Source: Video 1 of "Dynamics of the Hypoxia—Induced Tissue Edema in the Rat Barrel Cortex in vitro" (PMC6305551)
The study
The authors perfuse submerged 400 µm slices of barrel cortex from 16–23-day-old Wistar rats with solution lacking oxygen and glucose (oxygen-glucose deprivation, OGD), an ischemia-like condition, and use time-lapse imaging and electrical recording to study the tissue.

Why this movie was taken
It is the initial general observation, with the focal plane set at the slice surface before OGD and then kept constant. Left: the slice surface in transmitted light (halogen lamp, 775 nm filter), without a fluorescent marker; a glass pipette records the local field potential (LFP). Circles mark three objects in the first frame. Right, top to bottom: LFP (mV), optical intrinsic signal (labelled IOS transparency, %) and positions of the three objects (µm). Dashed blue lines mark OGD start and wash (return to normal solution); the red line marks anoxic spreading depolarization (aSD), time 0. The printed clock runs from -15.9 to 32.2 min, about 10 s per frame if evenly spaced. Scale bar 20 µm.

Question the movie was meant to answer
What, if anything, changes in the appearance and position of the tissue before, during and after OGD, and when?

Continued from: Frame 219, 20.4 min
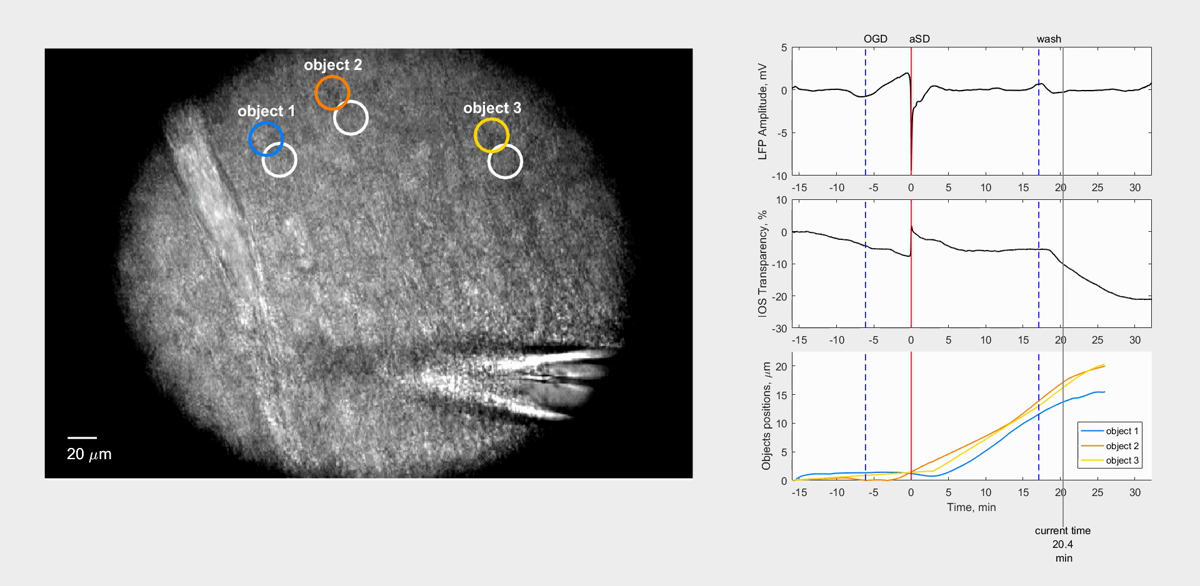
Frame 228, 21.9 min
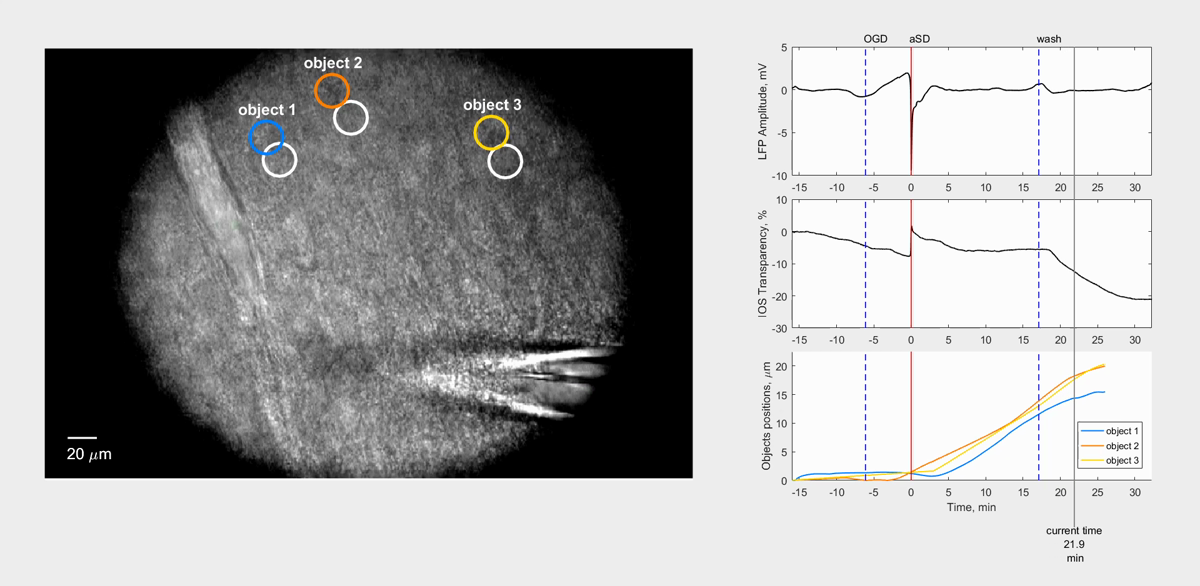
The tissue keeps losing transparency almost five minutes into the wash, while its deformation eases across the field. Texture of the tissue in focus moves about 1 µm over this interval, both beside the vessel-like structure and elsewhere, which is slower than during late OGD. The plotted objects reach just over 14 µm (object 1), near 18 µm (object 2) and about 17.5 µm (object 3). The apparent early slowing of object 1 is not matched by slower texture beside the vessel-like structure, so local tethering is not supported. Slower water entry as some pumping resumes, or stiffness of the swollen tissue, could slow the whole field; nothing moves back, so there is no sign of volume recovery.

Transparency falls to about -12.5%, slightly more slowly than before, as the whole field dims and fine neuropil grain softens. Opacity thus deepens while movement fades, which suggests that scattering is not set by tissue displacement alone. Continuing organelle or dendritic injury remains a probable cause. The LFP stays near zero, with no new mass depolarization and no evidence that synaptic function has returned.

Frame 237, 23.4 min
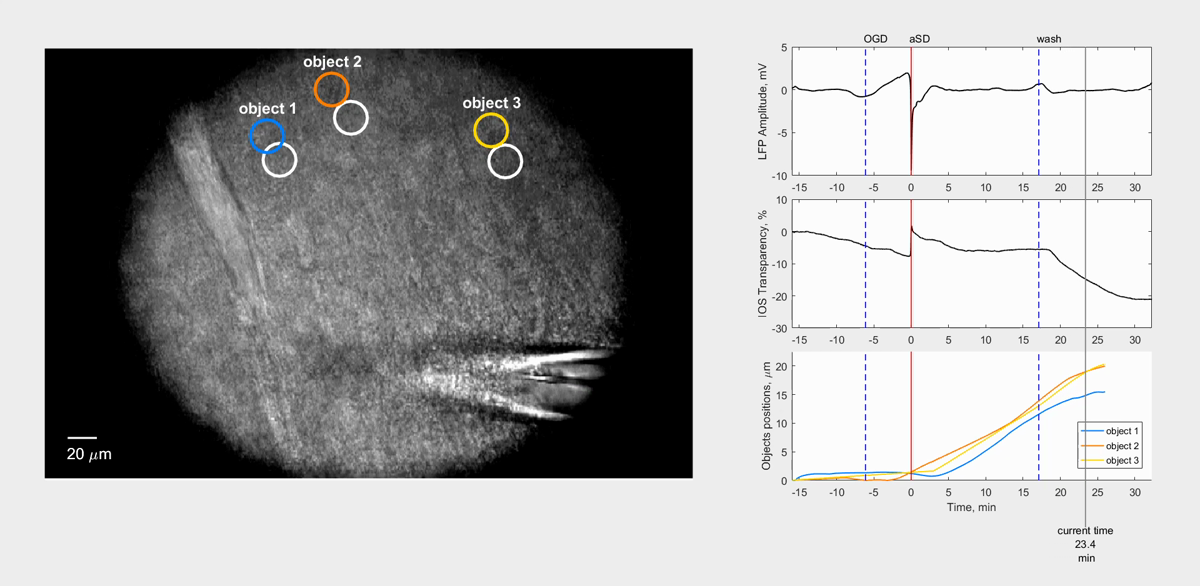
The tissue keeps turning opaque six minutes into the wash, but its lateral creep has all but stopped. Transparency falls from about -12.5% to nearly -15%, at roughly 1.6% per minute. Neuropil grain, faint somatic outlines and the inner texture of the vessel-like structure all fade together, while that structure's main edges can still be followed. A loss of contrast as well as brightness fits added scattering within the tissue, probably from swollen organelles and beaded dendrites, although further axial movement could also blur detail.

The surviving texture stays in place to within about 0.3 µm across the field. Plotted distances still rise, object 3 by about 1.5 µm to join object 2 near 19 µm and object 1 by about 0.5 µm to nearly 15 µm, but the tissue in focus does not show that advance. The marked objects may lie in surface tissue now above the focal plane, or may have become too faint to place accurately. Movement thus fades while opacity grows, so the two need different explanations. The LFP remains near zero, so the renewed supply has brought neither another mass depolarization nor visible structural recovery.

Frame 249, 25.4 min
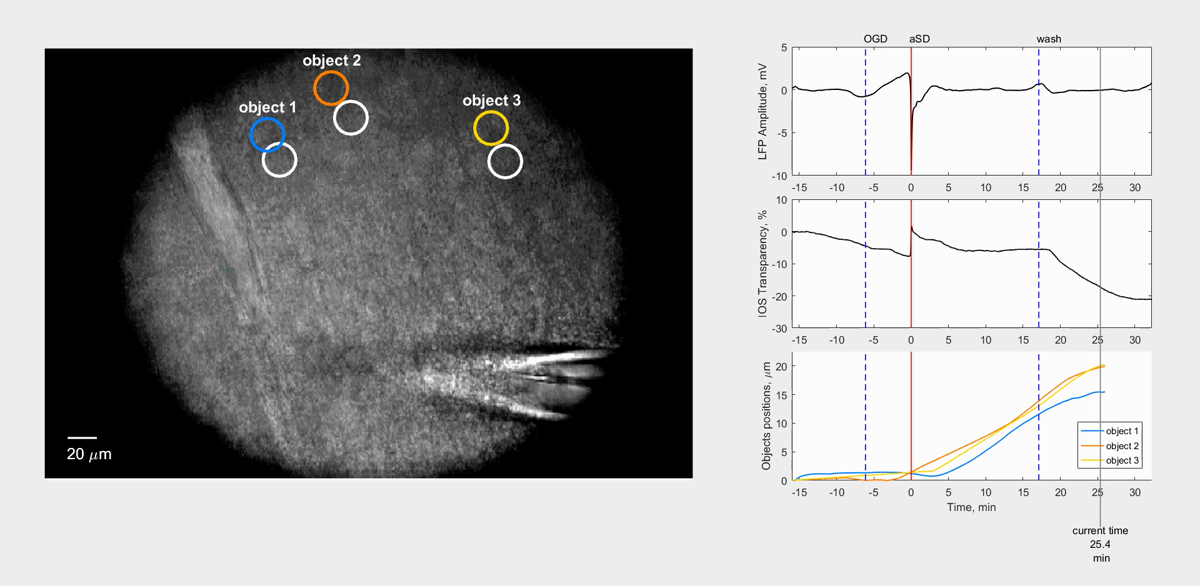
The slice is at a mechanical standstill about eight minutes into the wash, in its deformed state rather than returning to shape. Texture across the field moves less than about 0.5 µm in this interval, although the plotted distances of objects 2 and 3 still edge up to about 20 µm; object 1 stays at about 15.5 µm. Cells may have stopped gaining water because swelling has reached a limit set by osmotic balance and tissue stiffness, or because some pumping has resumed. The absence of backward movement means there is still no sign of volume recovery. The retained shift since aSD differs by place: about 17 µm in parenchyma on the far side of the vessel-like structure, against about 10–15 µm elsewhere above the pipette. That argues against a purely rigid slide.

Opacity still deepens, with transparency falling from nearly -15% to about -17%, but more slowly than before. Neuropil and the vessel-like structure dim together without a new change in arrangement. Scattering thus keeps growing after movement has stopped, consistent with continuing organelle or dendritic injury within tissue that is no longer expanding much sideways. The LFP stays near zero, which shows neither a second depolarization nor restored function.

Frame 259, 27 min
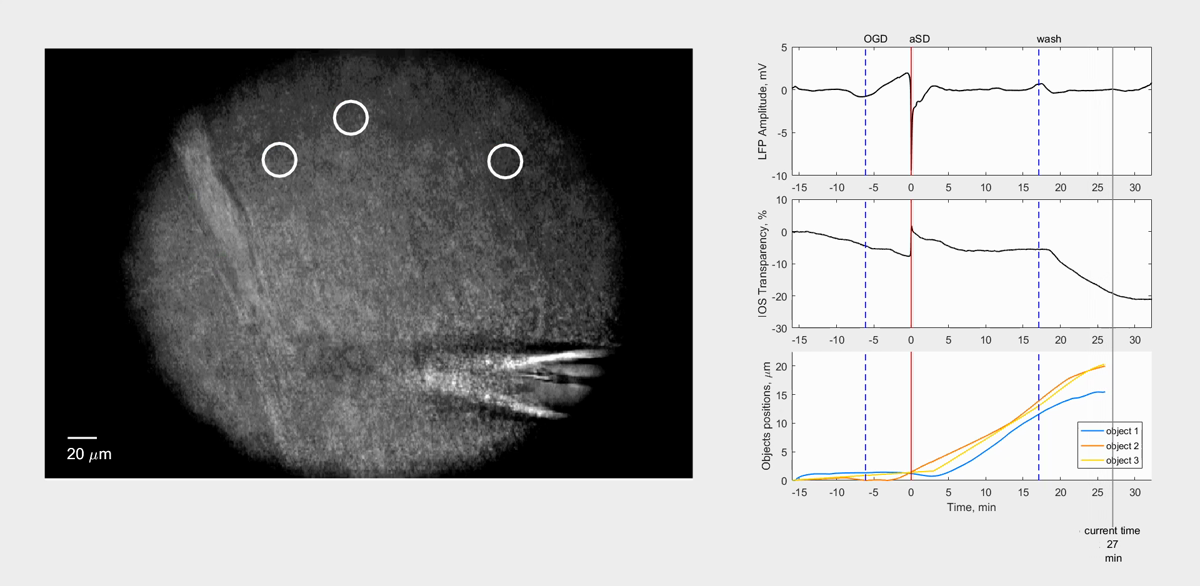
The tissue keeps growing more opaque almost ten minutes into the wash, with no visible return toward its original shape. Transparency slips from about -17% to -19%, at a little over 1% per minute, so whatever scatters the light is still accumulating, only more slowly. Swollen organelles and beaded dendrites remain the probable sources, perhaps nearing a limit of injury or swelling, though neither is resolved here.

Position tracking ends near 26 min, with object 1 at about 15.5 µm and objects 2 and 3 at about 20 µm. The surface features were probably too faint, or too far out of the focal plane, to follow; the end of the traces does not mean that cells disappeared. The texture still in focus stays put to within about 0.4 µm near the former object positions as well as elsewhere, and the vessel-like structure holds its place and outline. The lateral deformation has therefore stopped in the tissue that can be seen, while further movement in depth cannot be judged.

The LFP stays near zero, so there is no second mass depolarization and no evidence of restored function.

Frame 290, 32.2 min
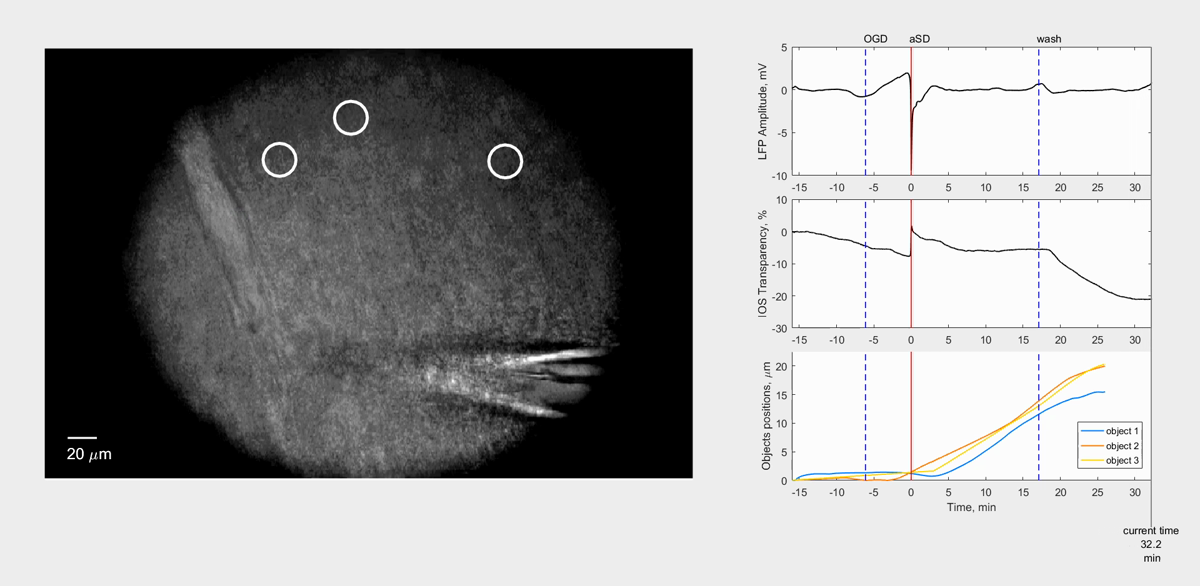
The tissue has settled into a new, opaque state about 15 min into the wash, without visible recovery. Transparency slips from about -19% to -21% and levels off near 30 min, so the processes adding scatter seem to have stopped or come into balance. If swollen organelles and beaded dendrites are the source, that injury may have reached its limit, although no structure here resolves it.

The vessel-like structure keeps its position and width, with fine lengthwise lines along its walls still visible, and the faint texture across the field stays in place to within 1 µm, so the tissue is neither advancing nor relaxing back. The somata seen at the start have not reappeared at the focal plane, as expected if the surface remains displaced.

The LFP creeps up to roughly +0.7 mV in the last two minutes. That is within earlier slow excursions, could be drift, and is not evidence of repolarization. Resupply thus did not reverse the deformation within this recording, but cell death cannot be inferred from these signals alone.

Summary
Neurons and glia in the slice use ATP-driven pumping to hold ion gradients and control their volume. Before OGD they were electrically quiet, while the whole field shifted together by about 1.5–2 µm. OGD began near -6 min. The LFP rose to about +2 mV, then plunged to nearly -10 mV at time 0 as cells near the pipette depolarized together. A front of higher light transmission entered from the pipette side and crossed to the vessel-like structure in about 20 s. Transparency jumped from -7.5% to about +2%, consistent with rapid water entry, then fell to a plateau near -6% by about 7 min.

The tissue deformed more slowly. Sustained movement began across the field within about two minutes after aSD and reached about 1 µm/min by wash, long after the LFP had returned near zero. Somata blurred while the vessel-like structure sharpened, probably because swelling lifted deeper tissue into focus. Wash came near 17 min. From about 18.5 min the tissue darkened, reaching -21% and levelling near 30 min; movement slackened from about 19 min and nearly stopped by 22–23 min, without reversing. Plotted object distances ended at 15–20 µm.

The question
The movie answers the question clearly for this field: both appearance and position change, on different schedules. Before aSD, changes are small (-15.9 min to just before -0.107 min). At aSD the tissue brightens abruptly as a travelling front, with almost no displacement (-0.107 to 0.226 min). Over the next minutes it shifts and somata leave focus (3.89–13 min). Movement continues into early wash (19.2 min), then fades while the tissue darkens (19.2–32.2 min).

It answers only partly why. Swelling is the likely cause, but volume and depth are not measured, and one slice without an OGD-free control cannot fully exclude drift. The stationary pipette and unequal paths of different areas argue against simple drift. Other recordings of this study support swelling: after aSD one slice's borders expand, by about 50 µm at wash and more afterwards, and another's surface rises during OGD. Before aSD the plotted transparency falls while the tissue in view brightens slightly, so that early decline should not be read as a tissue response.

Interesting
1. Opacity deepens only after wash, starting about 1.5 min into it, and lateral movement slackens soon afterwards. Resupply may trigger mitochondrial swelling or further dendritic beading while resumed pumping or tissue stiffness limits expansion. The timing is clear, the cause uncertain. Other slices also scatter more light after return to control saline, without recovery (PMC4011844). Test: prolong OGD without wash, and image labelled dendrites and mitochondria by two-photon microscopy.

2. Tissue does not move as one piece. Parenchyma beyond the vessel-like structure shifts most, about 17 µm mainly along that structure, while tissue on the pipette side shifts less and partly toward it. Swelling may vary locally, or the vessel may guide the strain. The difference is clear, its cause a guess. Test: map displacement in 3D around labelled vessels across many slices.

3. The vessel-like structure looks narrower from about 13 min onward than at 6.88 min. Pericyte constriction, compression by swollen parenchyma, or a different optical section could explain it. I have low confidence in true narrowing, since focus depth probably changed. Test: collect z-stacks with a vessel-wall label, with and without blocking pericyte contraction.

